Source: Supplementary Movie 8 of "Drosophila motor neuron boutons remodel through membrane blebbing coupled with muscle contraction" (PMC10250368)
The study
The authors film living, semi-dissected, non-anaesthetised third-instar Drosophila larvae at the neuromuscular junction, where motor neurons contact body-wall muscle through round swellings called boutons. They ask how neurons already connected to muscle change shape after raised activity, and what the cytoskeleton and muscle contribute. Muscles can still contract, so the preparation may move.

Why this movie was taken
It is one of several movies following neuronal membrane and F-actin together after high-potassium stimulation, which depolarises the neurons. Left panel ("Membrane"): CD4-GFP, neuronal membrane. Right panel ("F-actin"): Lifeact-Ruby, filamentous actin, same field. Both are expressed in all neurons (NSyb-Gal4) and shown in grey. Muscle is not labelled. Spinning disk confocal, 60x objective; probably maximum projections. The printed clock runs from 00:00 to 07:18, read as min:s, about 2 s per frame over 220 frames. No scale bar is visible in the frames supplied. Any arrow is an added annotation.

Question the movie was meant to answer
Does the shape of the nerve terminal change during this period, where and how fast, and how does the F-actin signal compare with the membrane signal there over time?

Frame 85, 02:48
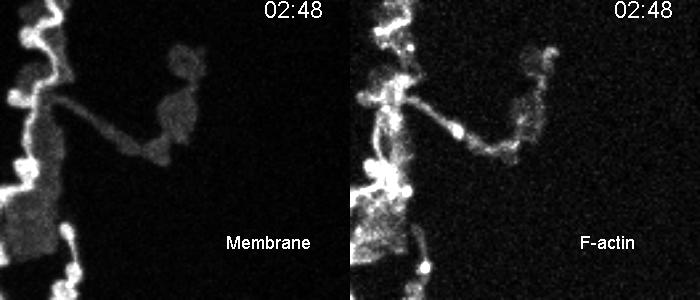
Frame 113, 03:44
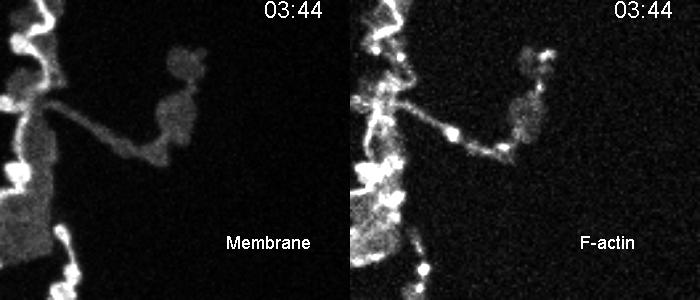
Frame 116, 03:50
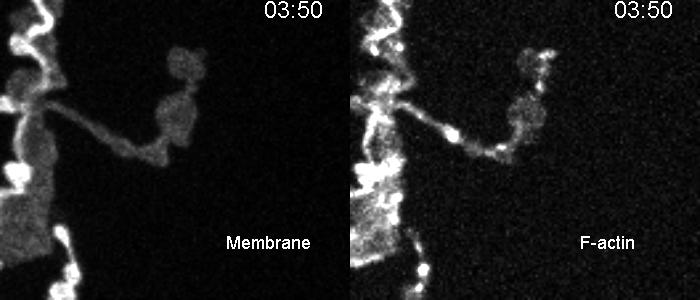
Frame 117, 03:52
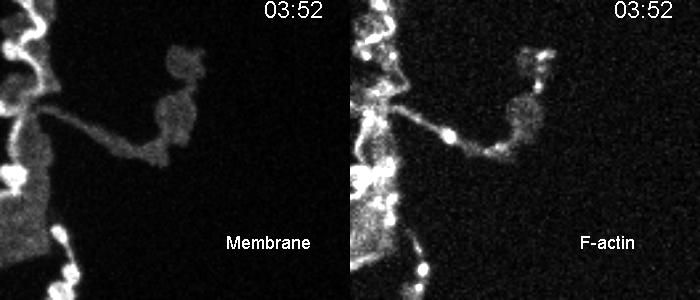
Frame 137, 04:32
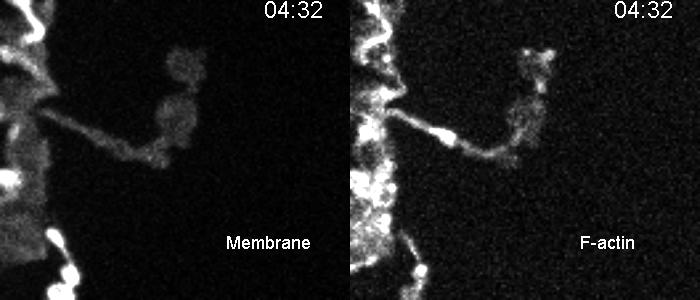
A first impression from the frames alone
The bud emerges beside a long-standing F-actin-poor zone between two dense F-actin patches. From about 02:30 the Lifeact close-ups repeatedly show a dim oval in the broad process. A dense patch at the branch point lies above it and a large dense cluster lies below. At 05:26 to 05:36 the bud appears on the edge of this dim segment, not at either patch. Earlier strong patches came and went without outgrowth. A locally thin cortex may therefore mark where a bleb can form minutes before the triggering pull, with the flanking actin-rich regions resisting it. In other cells, blebs start where cortex is weak or detached; that it applies here is inference. The dim area could also be projection geometry between two overlapping neurons.

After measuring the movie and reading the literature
New bouton grows from an actin-poor shoulder
In one stimulated fly nerve ending, a new swelling grew from a slightly bulging stretch of edge that had held less F-actin than most of that edge for over five minutes, but other movies do not show that low F-actin picks the place.

The test this idea needs, whether low-actin edge predicts bud sites across many blind-scored buds, could not be run. On the three scorable events it passes once and fails twice. So the observation stands for one bud; the rule does not.

The observation is real. I traced the membrane edge of the broad process and compared Lifeact with CD4-GFP in its outer 8 pixels. Without choosing a zone, the lowest ratio sits at about a third of the way down in every epoch before the event, and the bud bulges most there. That zone has a median ratio of 0.79, against 2.90 elsewhere, and is lower in 161 of 161 frames, though these are repeated views of one edge. CD4 is not dimmer there and the panels register to within 0.6 pixel. Against a clean match, the bud's lower margin overlaps edge with ratio 1.5-2.5, and part of the late fall is a CD4 rise during focus loss.

Two corrections matter. The deficit is present from the first frame, not 02:30. And the edge there is already a shoulder, with F-actin set back from the membrane by 5.5-7 pixels early and mostly 7-16 later. The bud looks like renewed expansion of an existing actin-poor lobe, straddling abrupt movement. That the lobe was an earlier bleb, that its cortex is weak, and that a muscle pull drove it are untested. Shape and low actin coincide, so this movie cannot separate them. Strong F-actin later in the bud argues against a neuron lacking the reporter.

In Movie 6 part of the budding sector loses F-actin before its radius grows, but another part does not, and equally low sectors never bud. In Movie 7 the lobe is nearly Lifeact-empty, yet the bud forms beside its only punctum. Movie 10 is inconclusive and Movie 9 starts too late.

The source paper reports low F-actin in new boutons and proposes local actin weakening as priming. Supplementary Fig. 7 shows this same bud with an actin-poor edge at 00:00. I found no profile of the parent edge before outgrowth. In review the authors called cortex rupture too small for light microscopy. Geometry is a recognised alternative for bleb-site choice in other cells.

Verdict: one well-measured event, a new case of a known kind. Deciding test: blind edge profiles before outgrowth for the paper's 53 boutons, comparing low-actin flat edge with low-actin bulging edge.

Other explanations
1. Shape sets the site: the free bulging part expands, and low actin only reflects distance from the core strands, about 0.25. For: shoulder and deficit coincide, so this movie cannot separate them; Movies 6 and 7 do not show low actin choosing the spot. Against: nothing decisive.
2. A locally weak cortex primes the edge and sets the site (first reader), about 0.2. For: lasting deficit here; part of the Movie 6 bud sector falls before growth. Against: unbudded equally low sectors in Movie 6; bud at the local actin maximum of the Movie 7 lobe; no force or cortex measurement.
3. Projection or two overlapping neurons, about 0.1. For: maximum projection likely, no z data. Against: CD4 not lower there; the lobe later shows strong Lifeact.
4. Misregistration, bleaching or focus, about 0.03. Against: shift at most 0.6 px compared with a gap of 5.5 px or more; deficit present in focused frames from frame 1.

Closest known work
Nearest opened: PMC10250368 (the source): same bud, low F-actin during outgrowth, local actin weakening proposed as priming, actin-poor edge visible at 00:00 of Supplementary Fig. 7. What is left as new: the 5-minute edge profile before outgrowth and the pre-existing shoulder, in one event.
PMC5532237 (opened, passages): bleb-site selection in Dictyostelium; reviews cortical weakening and shows geometry can predict sites. Differs: not neurons, and favours concave edges whereas this one is convex.
PMC5709380 (abstract opening only): size of weakened cortex needed for a bleb; not neurons.
PMC6709223 (abstract opening only): activity-induced boutons at this synapse; no actin timing in the part read.
Chikina et al. 2019 (not opened; cited): actin-network gaps proposed as bleb sites.

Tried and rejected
Rejected as causes: channel shift, saturation, defocus, thinner membrane. First Movie 6 profile had a centre about 7 px off and suggested a lasting minimum at 140 degrees; redone in a check. First edge trace failed before about frame 48; redone in a check. Movie 10 ratios too noisy. Spikes on the distal chain (chain ratio 1.0-1.3) too small to score. Not run: blind scoring across many buds, laser weakening of the cortex, z-resolved analysis. Withdrawn from the first draft: that low F-actin is 'permissive', and a 9-16 px gap for all frames.

